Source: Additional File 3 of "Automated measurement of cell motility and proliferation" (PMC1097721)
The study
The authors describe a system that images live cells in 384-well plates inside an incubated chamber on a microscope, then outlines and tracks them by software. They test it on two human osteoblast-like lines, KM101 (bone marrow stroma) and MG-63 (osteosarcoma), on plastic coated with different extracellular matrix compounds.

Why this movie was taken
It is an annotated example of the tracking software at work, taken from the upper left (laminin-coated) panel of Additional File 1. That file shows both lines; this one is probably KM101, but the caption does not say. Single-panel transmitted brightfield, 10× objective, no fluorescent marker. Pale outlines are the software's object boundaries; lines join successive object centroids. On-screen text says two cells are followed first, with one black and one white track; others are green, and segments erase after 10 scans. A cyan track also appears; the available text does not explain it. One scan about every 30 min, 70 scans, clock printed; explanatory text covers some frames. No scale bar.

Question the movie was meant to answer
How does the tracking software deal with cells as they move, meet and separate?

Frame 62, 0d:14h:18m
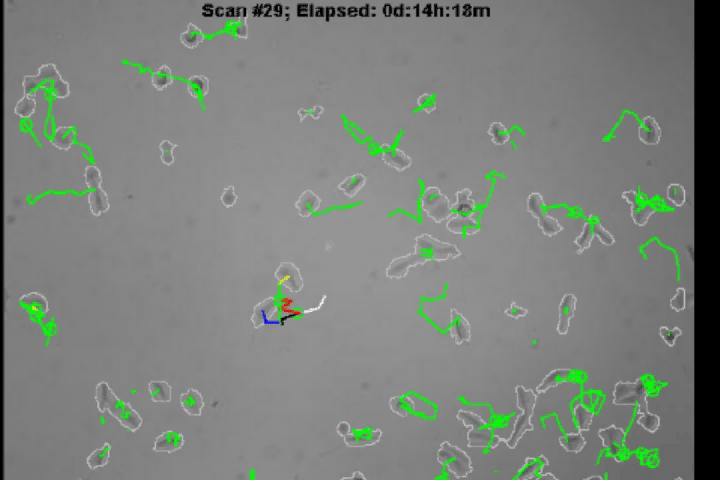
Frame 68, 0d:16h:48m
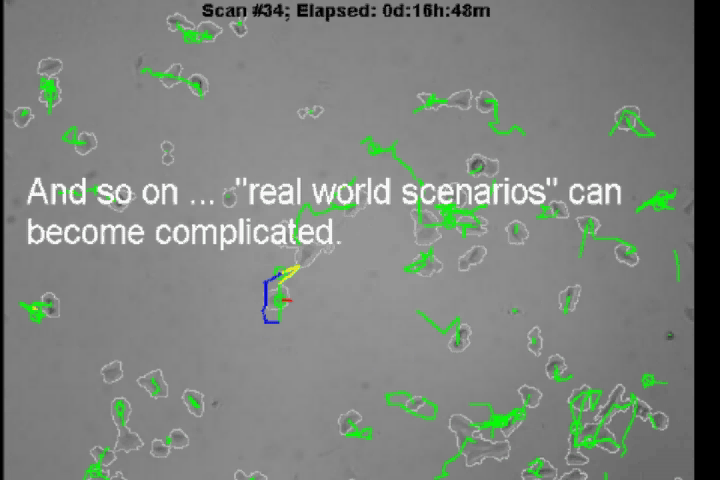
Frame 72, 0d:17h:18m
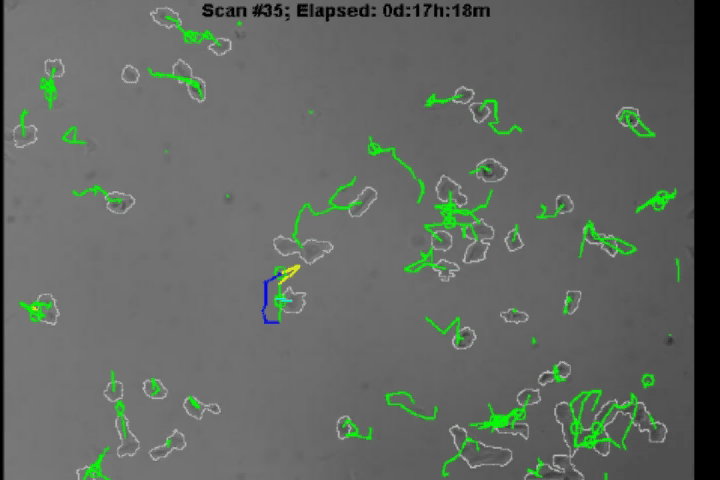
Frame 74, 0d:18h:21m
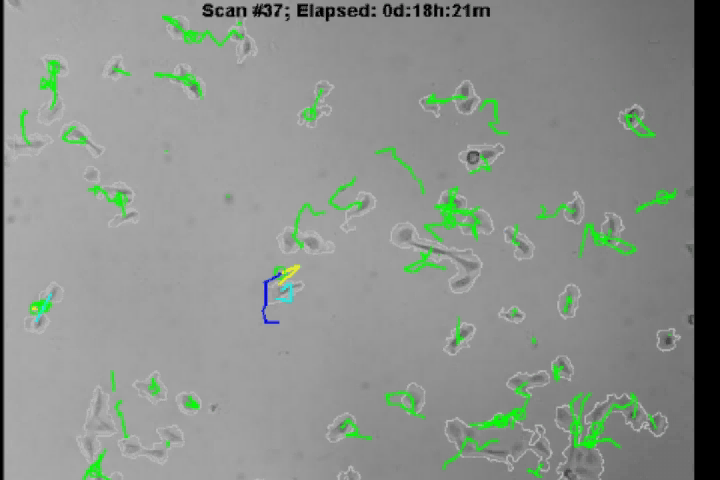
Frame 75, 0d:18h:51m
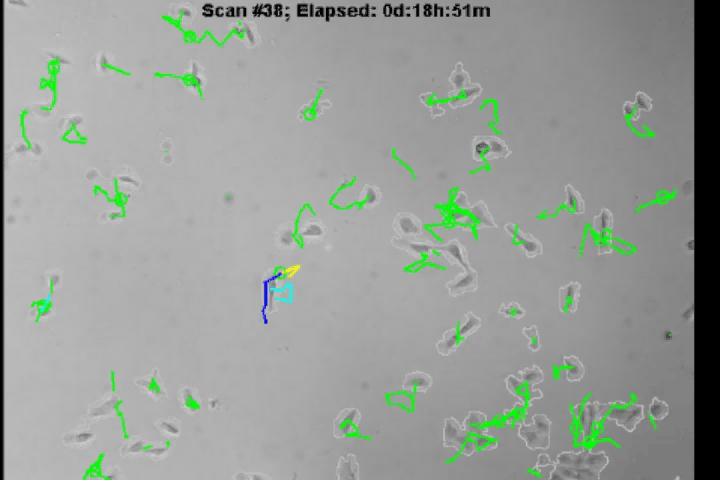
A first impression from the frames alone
A second dark round body arises from a known cell and travels with a flat partner for about 15 h. Seen: one of two neighbouring cells is compact, round and dark from 14h18m to 16h48m with no cleavage. It then overlaps its neighbour at 17h51m to 18h21m. From 19h21m a sharply dark round body sits against a flat cell. The pair moves several body lengths over the rest of the movie. The dark body lies beside, behind or at the forward tip of the flat cell in different scans (for example 23h51m, 1d01h21m, 1d02h51m). The notes describe carried bodies only at upper right and far right; here the likely origin of the cargo is visible. Inference: a cell that failed to divide or was dying was held by its neighbour. Partial engulfment, entosis, or one cell with a raised rounded body are alternatives. The changing position of the cargo argues against a simple trailing remnant.

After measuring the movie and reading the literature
A crawling cell carries a round dark body
In one pair of cells, a small dark round body, probably a neighbour that had rounded up, stayed against one flat crawling cell for 15 hours and shifted around it; whether it was dying, and what held it there, was not tested.

What cannot be settled comes first: there is no viability, membrane or nuclear marker, no depth, and no usable view after scan 69. So whether the body is alive, engulfed or actively held is untested.

What is seen is one pair. In the upper left of a field of probably KM101 cells on laminin, a dark round body accompanies one flat cell in 31 of 31 scans, 39 to 69, or 15 h. It is about 10 pixels wide, which by the paper's scale is about 19 um, the size of a whole rounded cell (inference). The pair covers 292 pixels, reaches 107 from its start and loops back rather than steadily crossing the field.

The body is not a simple tail. In 25 moving steps it was ahead 8 times, beside 5 and behind 12, close to chance, and its bearing passed through all four quadrants. In many scans the two are distinct shapes; in several they overlap or join. I infer, without proof, that it lies outside the flat cell.

Origin is only partly established. The right-hand of two neighbours was elongated until scan 27, then compact for 7 scans without visible cleavage. The neighbour overlapped it, and at scan 39 one round and one flat cell remain. Their identities cannot be followed between frames 75 and 76. Brightness also jumps at scans 35-38, and compact dark blobs across the field rise from 0.27 to 3.66 per scan. The apparent sudden darkening counts little.

The best comparison is one case in the authors' MG-63 movie, on uncoated plastic. Neighbours round up, others respread, and one dark sphere sits beside a flat cell for about 31 frames, roughly 15 h, then fragments. That makes a doomed rounded cell plausible here, but this pair's body is not seen to break up, and that case begins with an apparent division.

My reading, at about 50%, is a rounded, arrested or dying neighbour stuck to a motile cell. A living arrested cell, slow engulfment and one cell with a raised body remain open; entosis is unlikely.

In the text I read, the paper treats debris only as stationary objects and does not report this; Figure 1A shows dark round bodies without comment. The nearest opened paper describes non-migrating astrocytes that bind and gather corpses; amoebae carry beads by unspecific adhesion. What is left as new is one crawling example, of minor interest.

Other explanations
1. A living rounded or mitotically arrested cell that would later respread, about 17%. For: rounding without cleavage; no death seen in this pair. Against: 15 h is very long for normal mitosis (established knowledge). Undecided because the movie stops.
2. Slow or incomplete engulfment, about 13%. For: long contact, overlap and mottling in frames 98-105; stromal cells can take up dead cells (abstract). Against: distinct shapes and changing sides in many scans. No vacuole is visible but 10x brightfield could not exclude one.
3. One cell with a raised rounded body, bleb or retained tail, about 12%. For: dark and flat parts join in frames 93-94 and 104-105; no gap was measured. Against: distinct shapes in frames 76-82 and 95-96; two cells went in.
4. Different bodies or purely optical effect, about 5%. For: step at scans 35-38. Against: continuous in all 31 scans after it.
5. Entosis, about 3%. For: a rounded body next to a host cell. Against: shape lies outside the flat cell in many scans.

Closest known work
PMC3312890 (passages opened), nearest: astrocytes stay tightly bound to condensed dead cells, gather and engulf them in vitro. Same: dead cells held by non-professional phagocytes in time-lapse. Differs: astrocytes do not migrate and engulfment is proved by confocal and EM. Left as new: one human osteoblast-like cell that crawls with a round body for 15 h, with fate and mechanism unknown.
PMC6364505 (passages opened): Dictyostelium carries inert particles by unspecific adhesion (24 of 44 collisions). Same: crawling cell moves external cargo. Differs: amoebae and beads.
PMC10349065 (abstract only): marrow stromal cells take up dead neutrophils; uptake by flow cytometry, no carried body.
PMC5505699 (abstract only): mitotic rounding can drive entosis in epithelial cells; no internalisation shown here.

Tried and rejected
First tracking script gave no output. The automatic darkest-point tracker slipped in some frames; 11 positions set by eye in a check. Body area below a darkness threshold was too disturbed by overlays to test shrinkage. Debris contrast as a focus control was spoiled by software outlines, so lighting and focus could not be separated. Following the pair past scan 69 failed for resolution. The cyan/magenta pair was viewed first and is not this pair. Searches for carried or piggybacked dead cells gave no direct match.

